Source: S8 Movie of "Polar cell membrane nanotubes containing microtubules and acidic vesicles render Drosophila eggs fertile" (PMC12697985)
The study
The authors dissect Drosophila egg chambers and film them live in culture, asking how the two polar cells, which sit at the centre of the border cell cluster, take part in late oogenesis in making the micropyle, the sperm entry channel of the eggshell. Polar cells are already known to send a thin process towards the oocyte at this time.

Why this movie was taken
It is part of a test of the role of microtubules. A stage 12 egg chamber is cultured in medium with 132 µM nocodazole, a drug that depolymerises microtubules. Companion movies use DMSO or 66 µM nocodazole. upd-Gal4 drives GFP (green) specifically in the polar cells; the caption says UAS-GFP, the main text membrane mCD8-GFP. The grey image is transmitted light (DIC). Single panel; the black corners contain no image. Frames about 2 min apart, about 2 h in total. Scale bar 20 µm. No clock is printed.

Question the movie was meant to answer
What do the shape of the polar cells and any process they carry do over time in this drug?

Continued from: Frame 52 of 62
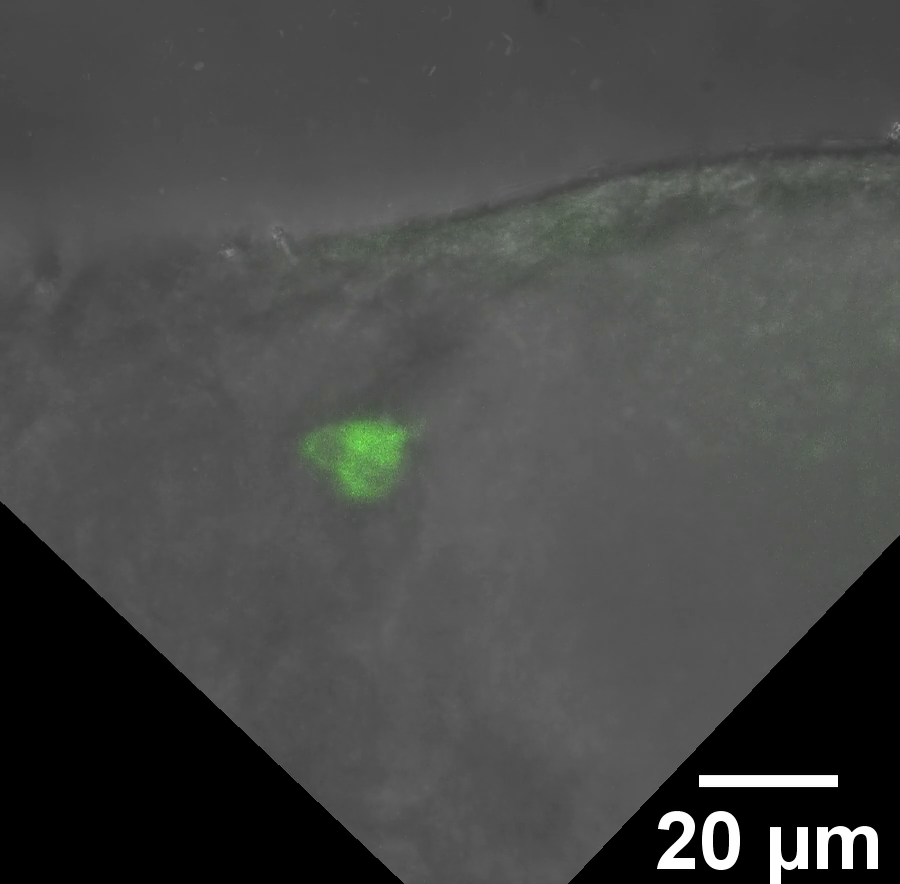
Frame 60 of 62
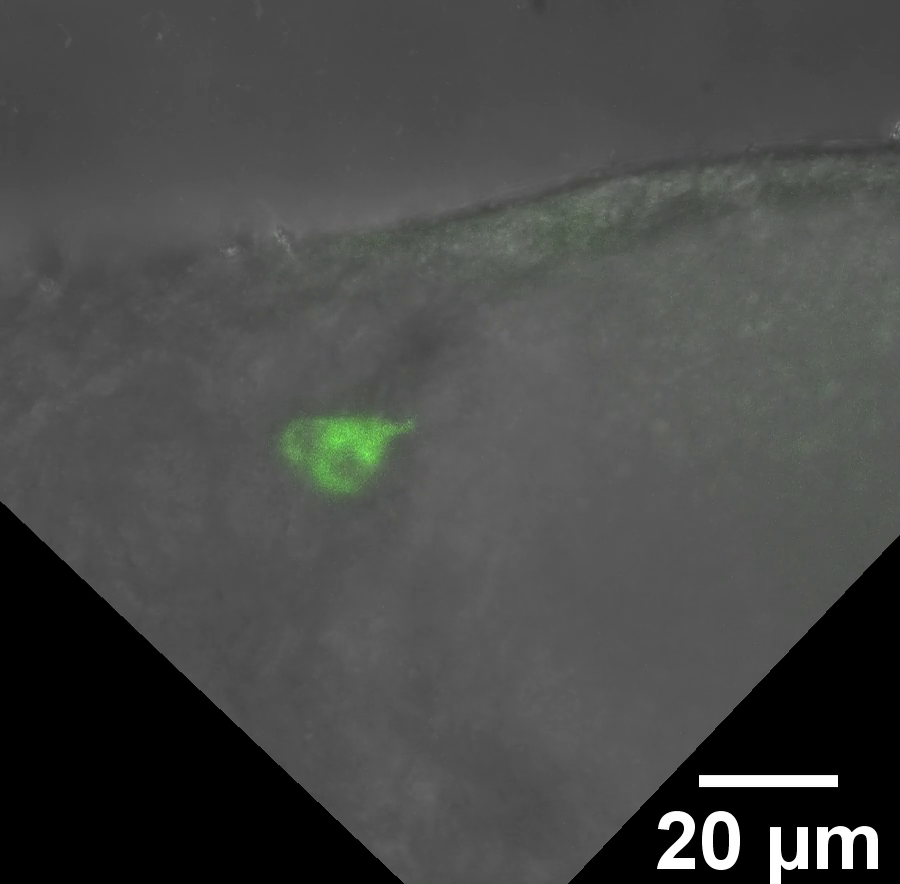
The polar cells now carry a clear, continuous process on the presumed oocyte side, a thin neck about 3 to 4 µm long with a slightly swollen tip. It takes the place of the faint spike seen at that corner, and its tip lies almost where the spike ended.

Over these roughly 16 minutes the cell bodies slide 2 to 3 µm away from the process while the follicle cells stay put, yet the tip shifts only about 1 µm, and sideways rather than toward the oocyte. This suggests a tip held by adhesion to neighbouring cells or matrix, with the retreating bodies drawing out the neck, rather than active outgrowth. Such a tether needs little microtubule support, though drug-resistant microtubules may also remain.

Part of the gain is optical: the process brightens abruptly near the end, as both nuclei become clear dim ovals, without its tip moving forward. Whether it is the same structure as the faint streak seen early on cannot be told. Either way, a short process is present late in nocodazole, without collapse of the cells.

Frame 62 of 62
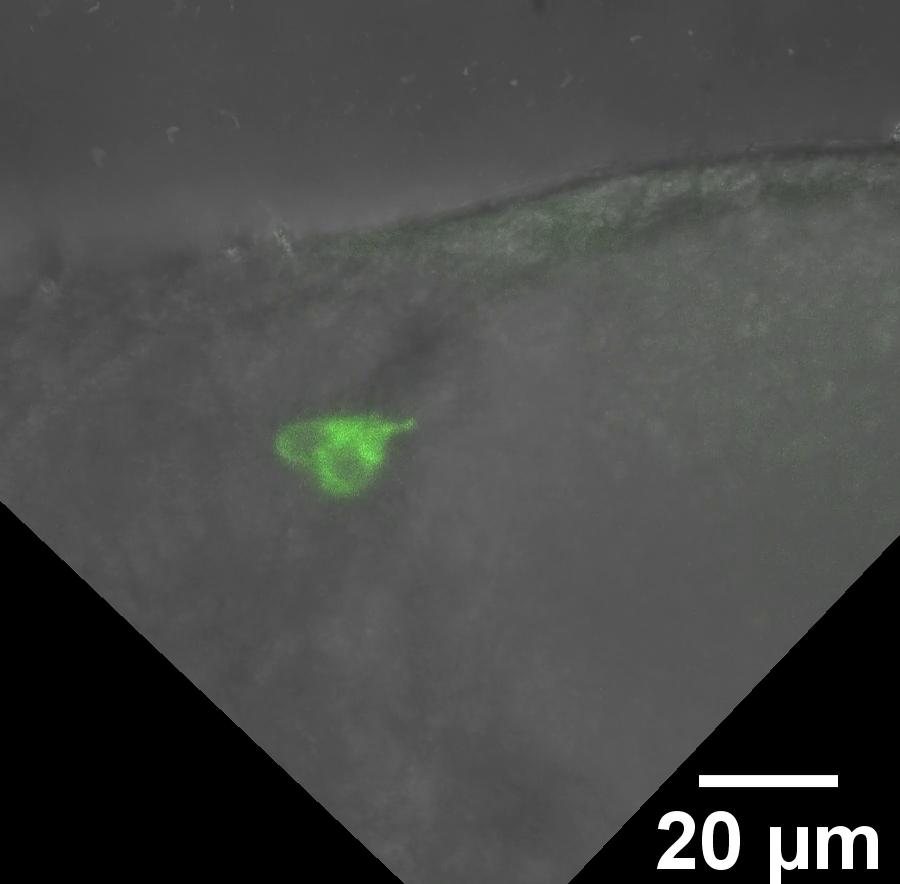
The polar cells keep their short process without extending or retracting it over these last 4 minutes or so. The neck remains continuous and about 4 µm long, and its swollen tip stays in place relative to the follicle cells. That fits an anchored tip, but the cell bodies near the neck barely move either, so this interval adds no new evidence that they are drawing it out.

The polar cell farther from the neck now shows a crisp rim around a dim oval, a deeper notch separates the two cells, and the pair spans roughly 20 µm including the process. The outer edge advances by less than 1 µm, so a sharper optical section explains this better than spreading.

Across about 2 hours in nocodazole, the polar cells neither collapse nor visibly build a long process. Adhesion, actin or resistant microtubules could maintain the short one. Whether microtubule loss blocks elongation needs the DMSO comparison, and out-of-focus parts could still be missed.

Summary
The two polar cells sit within the border cell cluster, whose outer cells help build the micropyle while the polar cells normally send a process toward the oocyte. The working idea is that microtubules support this process, with actin and adhesion setting cell shape. In nocodazole the pair stays intact for about 2 hours and builds no long process.

It begins as a compact pair about 14 to 15 µm across with a blunt stub. Until about 28 min a faint streak lies beyond the stub at a fixed offset and slowly dims, possibly a fine process already present before filming. The pair narrows by about 2 µm by 40 min and has regained only about 1 µm by 54 min. From 54 to 66 min the cell bodies shift away from the stub tip and the stub is drawn out to about 2 µm; its bright tip then vanishes within 2 min, leaving a tiny point that is still there at 86 min. After that the bodies retreat again while the tip hardly moves, and by 118 min a continuous neck about 3 to 4 µm long is visible. It persists to 122 min, when the pair with its process spans about 20 µm. Focus changes probably explain much of the variation in brightness and nuclear outline.

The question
The movie answers this partly. The cell bodies change outline modestly, without sustained rounding, breakup or collapse (frames 1, 11, 28, 44, 62). They carry a short projection that varies from stub to tiny point, and finally a clear neck (frames 60 to 62). No long process visibly grows. The late neck lengthens because its base retreats, and it also comes into better focus; its tip does not advance, so it does not show normal elongation.

The companion movies make the difference plain. In DMSO the process lengthens steadily, its tip going from about 9 to 17 µm from the centre of the cell bodies; in 66 µM nocodazole a stub of 1 to 2 µm still becomes a process of roughly 8 µm. Here the tip goes only from about 8 to 11 µm from the centre, mostly because the bodies move back. This fits a need for microtubules that the lower dose does not fully remove. In younger egg chambers nocodazole does weaken the microtubule focus of the polar cells (PMC3396602). The movie alone does not prove the cause: microtubules are not labelled, the drug also acts on every other cell, the time since drug addition is unknown, each condition is one egg chamber, and shifting focus could hide a fine process.

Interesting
1. The polar cell bodies move about 3 to 4 µm away from the process tip between frames 44 and 62, while the tip shifts only about 1 µm along that axis and the follicle cells do not move along it. The same pattern, smaller, occurs between frames 28 and 34. The tip may be anchored to border cells, eggshell matrix or the oocyte, so that the neck is drawn out as a tether. Confidence is moderate. Labelling E-cadherin, filming in 3D and cutting the neck by laser would test this.

2. The late neck leads back into bright signal near the junction of the two cells. Both cells might contribute membrane to one process, or one cell might make it alone. Confidence is low. Mosaic two-colour labelling would show which.

3. The projection's direction relative to the follicle cells swings: it is tilted about 40° toward them until about 54 min, nearly parallel to them by 86 min, and tilted about 15° again at the end. The pair may rotate within the cluster, perhaps because microtubule loss changes tension or adhesion, although whole-chamber tilt could look the same. Confidence is low. Labelling border cell membranes in 3D, with DMSO controls, would separate these.

